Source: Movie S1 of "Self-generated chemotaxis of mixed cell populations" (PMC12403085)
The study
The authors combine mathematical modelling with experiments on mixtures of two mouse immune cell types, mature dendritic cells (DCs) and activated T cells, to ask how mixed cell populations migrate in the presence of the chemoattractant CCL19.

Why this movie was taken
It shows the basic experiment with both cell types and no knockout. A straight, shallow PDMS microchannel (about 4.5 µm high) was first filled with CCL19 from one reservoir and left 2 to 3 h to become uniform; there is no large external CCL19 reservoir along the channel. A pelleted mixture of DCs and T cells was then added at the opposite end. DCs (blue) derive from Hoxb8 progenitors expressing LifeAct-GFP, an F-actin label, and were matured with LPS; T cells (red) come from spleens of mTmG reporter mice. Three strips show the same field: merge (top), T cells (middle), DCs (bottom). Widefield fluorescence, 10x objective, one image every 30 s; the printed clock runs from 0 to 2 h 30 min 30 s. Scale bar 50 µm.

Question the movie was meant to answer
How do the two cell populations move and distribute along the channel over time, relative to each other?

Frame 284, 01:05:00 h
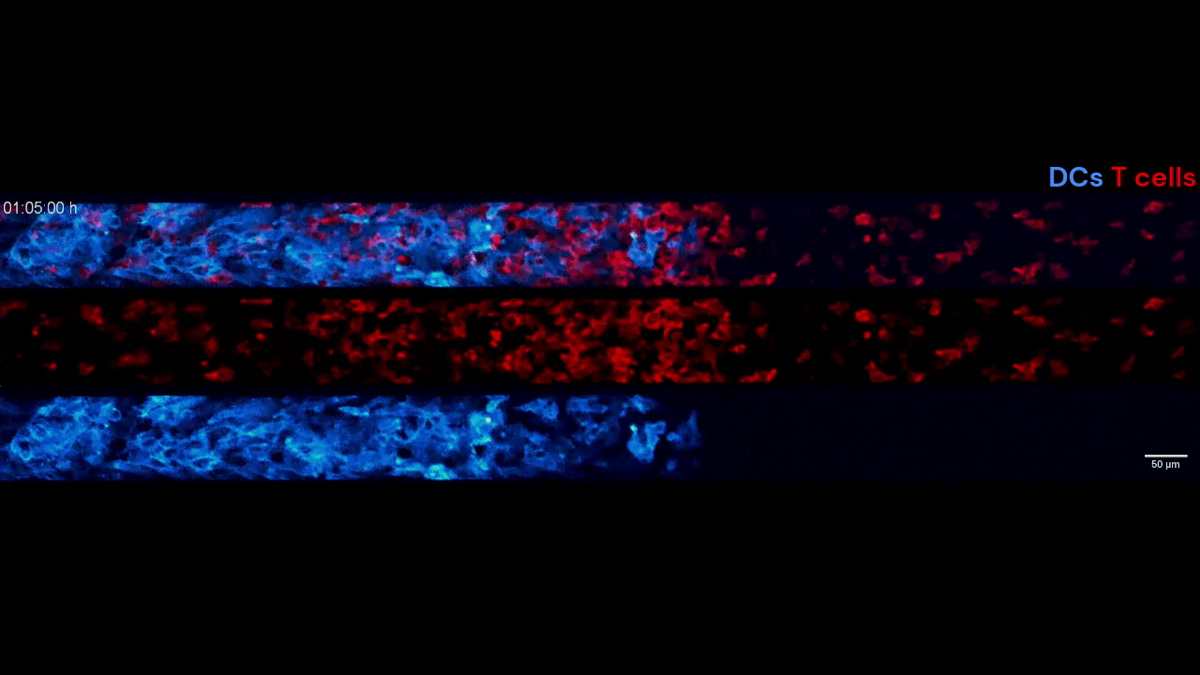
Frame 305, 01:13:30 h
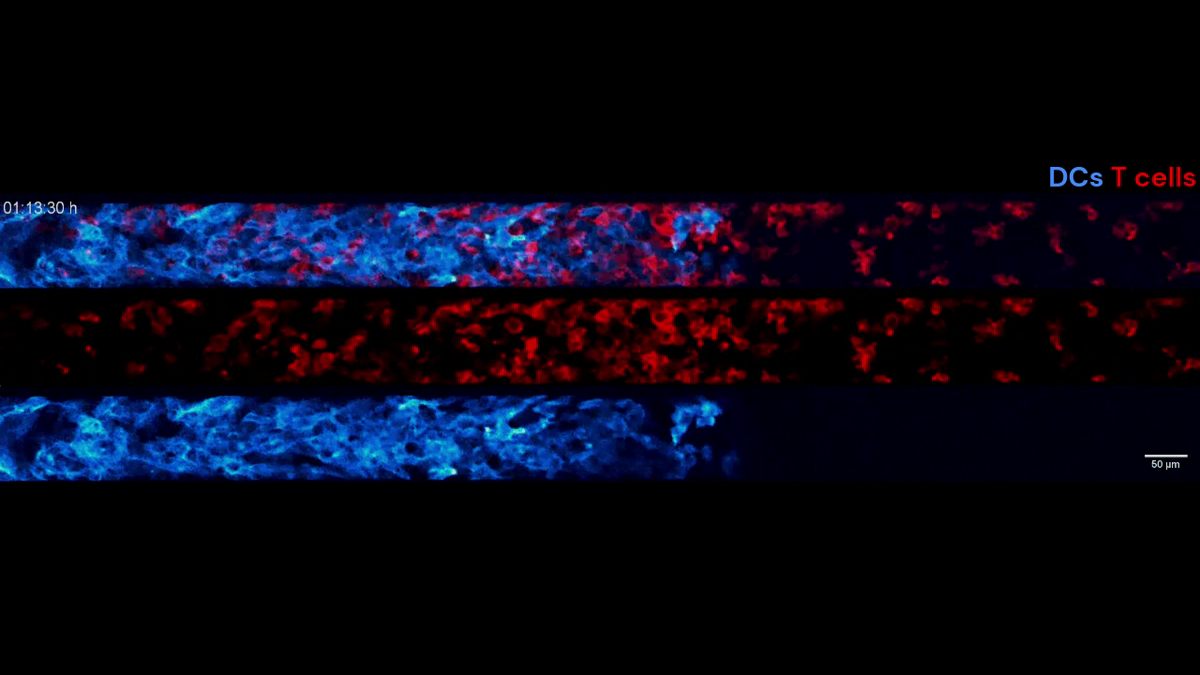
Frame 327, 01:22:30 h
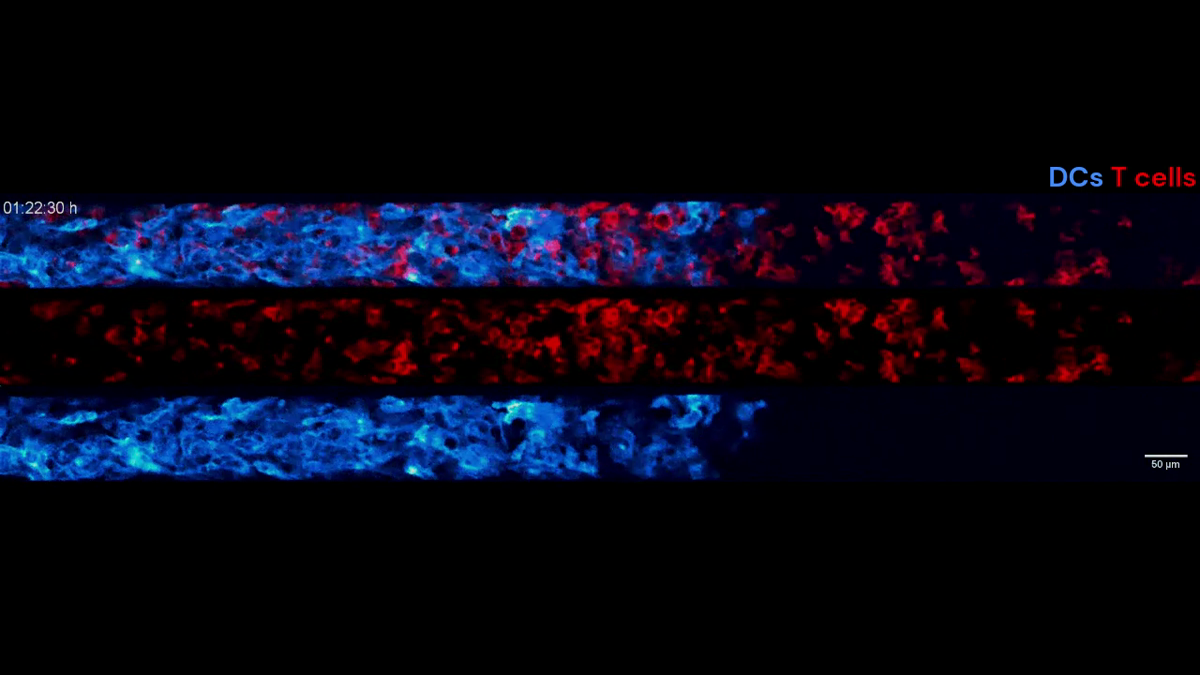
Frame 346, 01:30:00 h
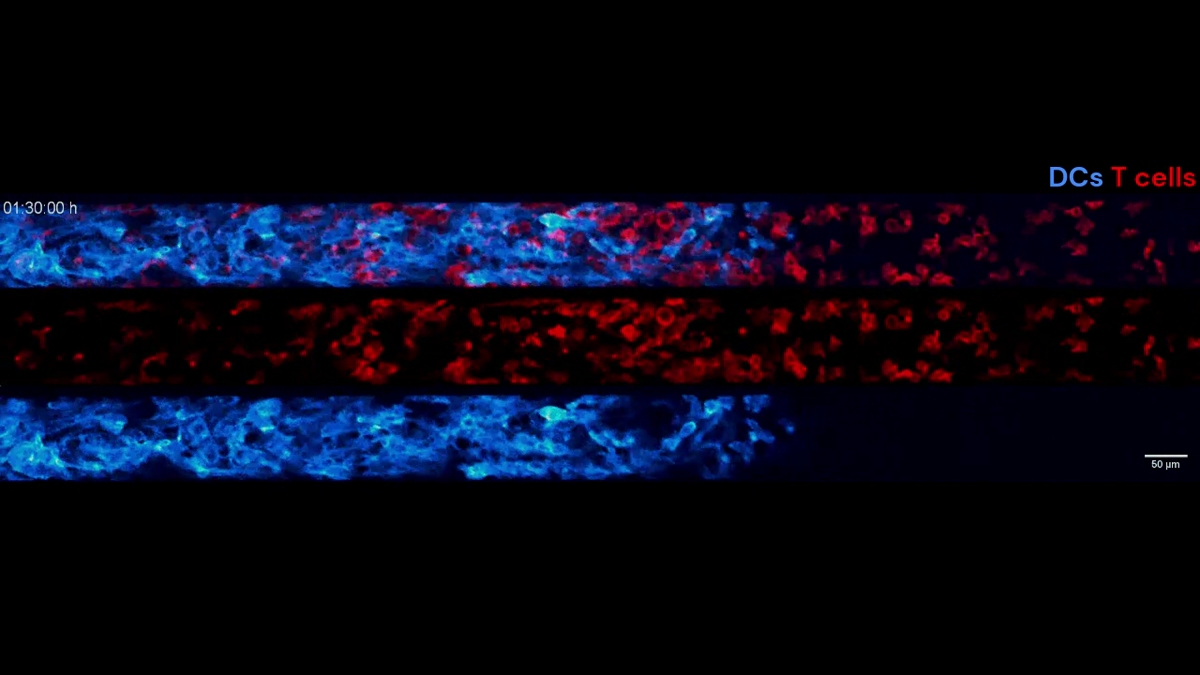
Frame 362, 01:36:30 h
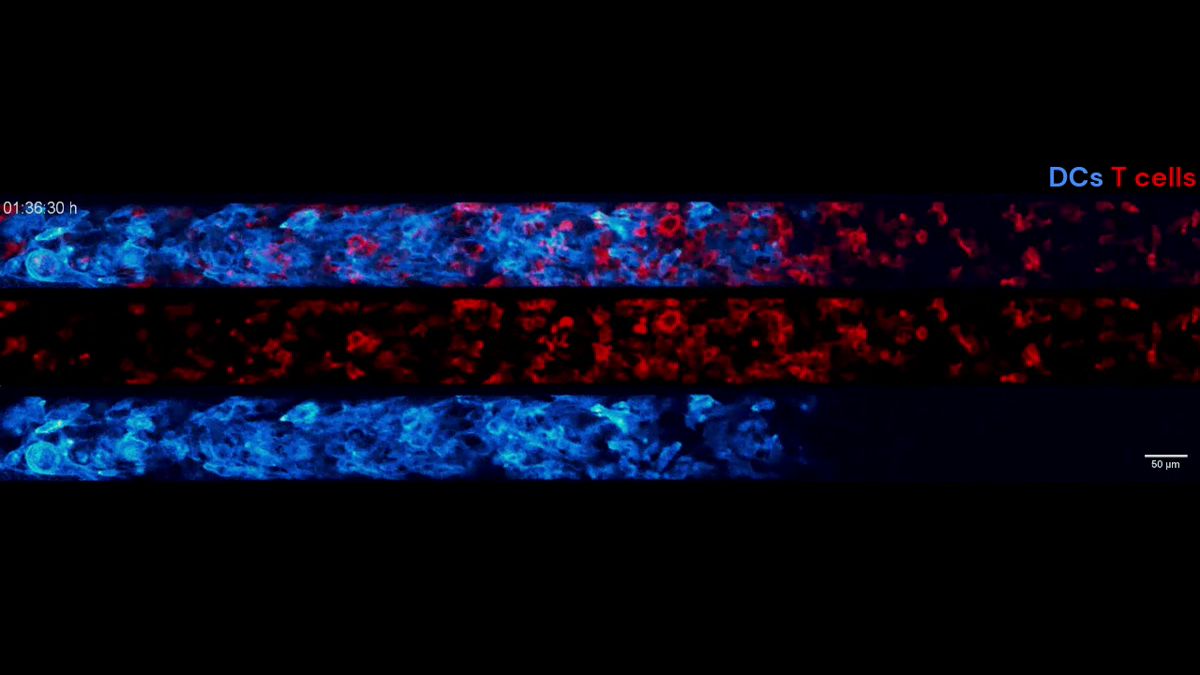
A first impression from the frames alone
A LifeAct-bright DC appears to stay wrapped around a rounded T cell for about 14 min, then leaves and becomes a fast runner. Seen in the close-ups: from about 01:08:30 to 01:22:30 a LifeAct-bright DC lies against a round T-lineage ring that sits in a dark LifeAct hole, with actin-rich arms cupping it around 01:13. Both shift little. By 01:25:30 the bright DC has moved beyond the T cell, which stays, and by 01:36:30 a similarly bright cell is roughly 100 µm further on, elongated with an actin-rich rear. Inference: if this is one cell, the fast DC in my later notes was previously arrested in a DC-T contact, so pauses inside the mass may reflect engagement and not only a weak gradient or crowding. Steric blockage by a wedged cell gives the same picture, and identity rests on brightness alone.

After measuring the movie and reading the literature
Dendritic cell curls round still T cell, leaves
In one crowded channel a bright dendritic cell curls around a nearly motionless round T cell for about 11 to 17 minutes and a bright cell then leaves and later runs ahead, but tracking cannot prove it is the same cell, and slowing beside still T cells is no greater than beside other still gaps.

Dendritic cells (DCs) migrating with T cells must squeeze through a slit packed with both. The first reader saw one bright DC hold a round T cell, leave and run. Two tests that this needs cannot be run here: dwell times at beads, and antigen or adhesion block. Two that could be run did not support it: single-cell identity came out inconclusive, and T-specific slowing was absent.

What is seen is one event. A round T cell about 14 um across moves only about 12 um in 20 min and sits in a LifeAct hole. DC actin covers 67-88% of its outline in all nine listed frames from f290 to f317, and about 40% from f322: a wrap of about 11 min, 15-17 min with partial contact. The C-shaped DC retracts its lower arm. From f321 a bright DC is followed to f389, at 4-8 um/min at first, pausing beside another red cell, and reaching 10-11 um/min only from about 91 min.

Whether wrapper and runner are one cell is unproven. Tracing the runner back to f307, about half its pixels lie around the T cell but 26-41% come from the upper left, where a second DC arrives, and under half of the paths are reversible; the same method was perfect on the isolated runner. Forward, 58% of the pixels around the T cell reach the runner. I put one cell at about 65%.

Cause is untested. Beside 14 slow T rings DC flow was 1.72 um/min below the mass; beside 13 slow low-red holes, 1.74 below. A pasted disc alone lowers it by 0.86. The holes are not proven inert. Contact actin was not steadily enriched (1.06 +/- 0.12; peak near the ring in 4 of 23 frames). In Movie S2, flow was low beside 10 of 11 slow CCR7-KO T tracks, but the disc artefact is just as large, so I withdraw that as support. Obstruction by a wedged cell is my best guess (55%), with adhesion (25%) and intrinsic pausing (15%) still open.

The paper's opened figures and passages give fronts and densities, not contacts. It states from unchanged DC speed with KO T cells that T cells are no mechanical drag; that speaks against a large population effect, not against one pause. Intermittent DC arrest and short DC-T contacts are known in lymphatic capillaries. What remains is one unproven example in a new setting.

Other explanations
1) Antigen-independent DC-T adhesion, about 25%. For: high wrap coverage, polyclonal anti-CD3/CD28 T cells with LPS-matured DCs, no antigen described, contacts of similar length known. Against: no excess slowing over low-red holes, no steady contact actin.
2) Intrinsic stop-and-go of the DC, about 15%. For: second pause at 85-90 min, wide flow spread p10 about 0, p90 about 7.5 um/min, 75% of DCs intermittently arrest in lymphatics. Against: its outline follows the ring, and the second pause is also beside a red cell.
3) Uptake or clearance of a swollen T cell, about 5%. For: round and immobile. Against: ring left outside the DC.
Separate question, identity: two DCs, the wrapper merging with or replaced by one arriving along the upper wall, about 35%. For: second DC in the kymograph, 26-41% of traced pixels from upper left, few reversible paths. Against: left limb appears to become the runner's rear over f318-f330, 58% forward landing.
Repeated frames and display saturation are excluded as causes.

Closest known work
Nearest opened: PMC6440485 (passages), intravital LPS-matured BM-DCs with T cells in lymphatic capillaries. Same: about 75% of DCs arrest intermittently; polyclonal contacts about 80% <10 min and about 5% >30 min; long-lived DC-T interactions reduce DC crawling speed. Differs: in vivo, MHCII tested, no LifeAct, no self-generated CCL19 front.
PMC8366227 (passages), review: short antigen-independent encounters come first; LifeAct-GFP DC synapses are multifocal; Rac1/2-null DCs fail to engulf T cells. Differs: conjugates, not migrating DCs.
PMC5404712 (passages): WASp and DC-side synaptic actin; no matching event found.
PMC4491822 (abstract only): slow antigen-capture phases in immature DCs. PMC6510777 (abstract only): T cells packed in 4 um channels.
Left as new: one probable wrap-and-release by a DC inside a packed self-generated front. I ran six searches; absence is not proven.

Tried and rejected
First ring tracker jumped to neighbours; replaced, and its track after about f340 discarded. Low flow at the focal ring (1.67 vs 3.38 um/min; fixed-annulus null 1st-5th percentile 1.14-2.16) looked like arrest but a static disc biases flow by -0.86. First null and hole set included empty channel; holes repeated inside the mass. In a check flow was below the null for 20 of 23 rings, not corrected for that bias. My first submission used Movie S2 as support; the added disc control removes it: T deficit -1.76 (SD 1.47) versus disc -1.61 (SEM 0.89). Random fixed S2 sites averaged -0.08, and T sites were lower in 9 of 11 pairs, but random sites contain no static object. Contact-actin enrichment not found. Controls that worked: 2 px shift recovered; clean runner traced back 100%.

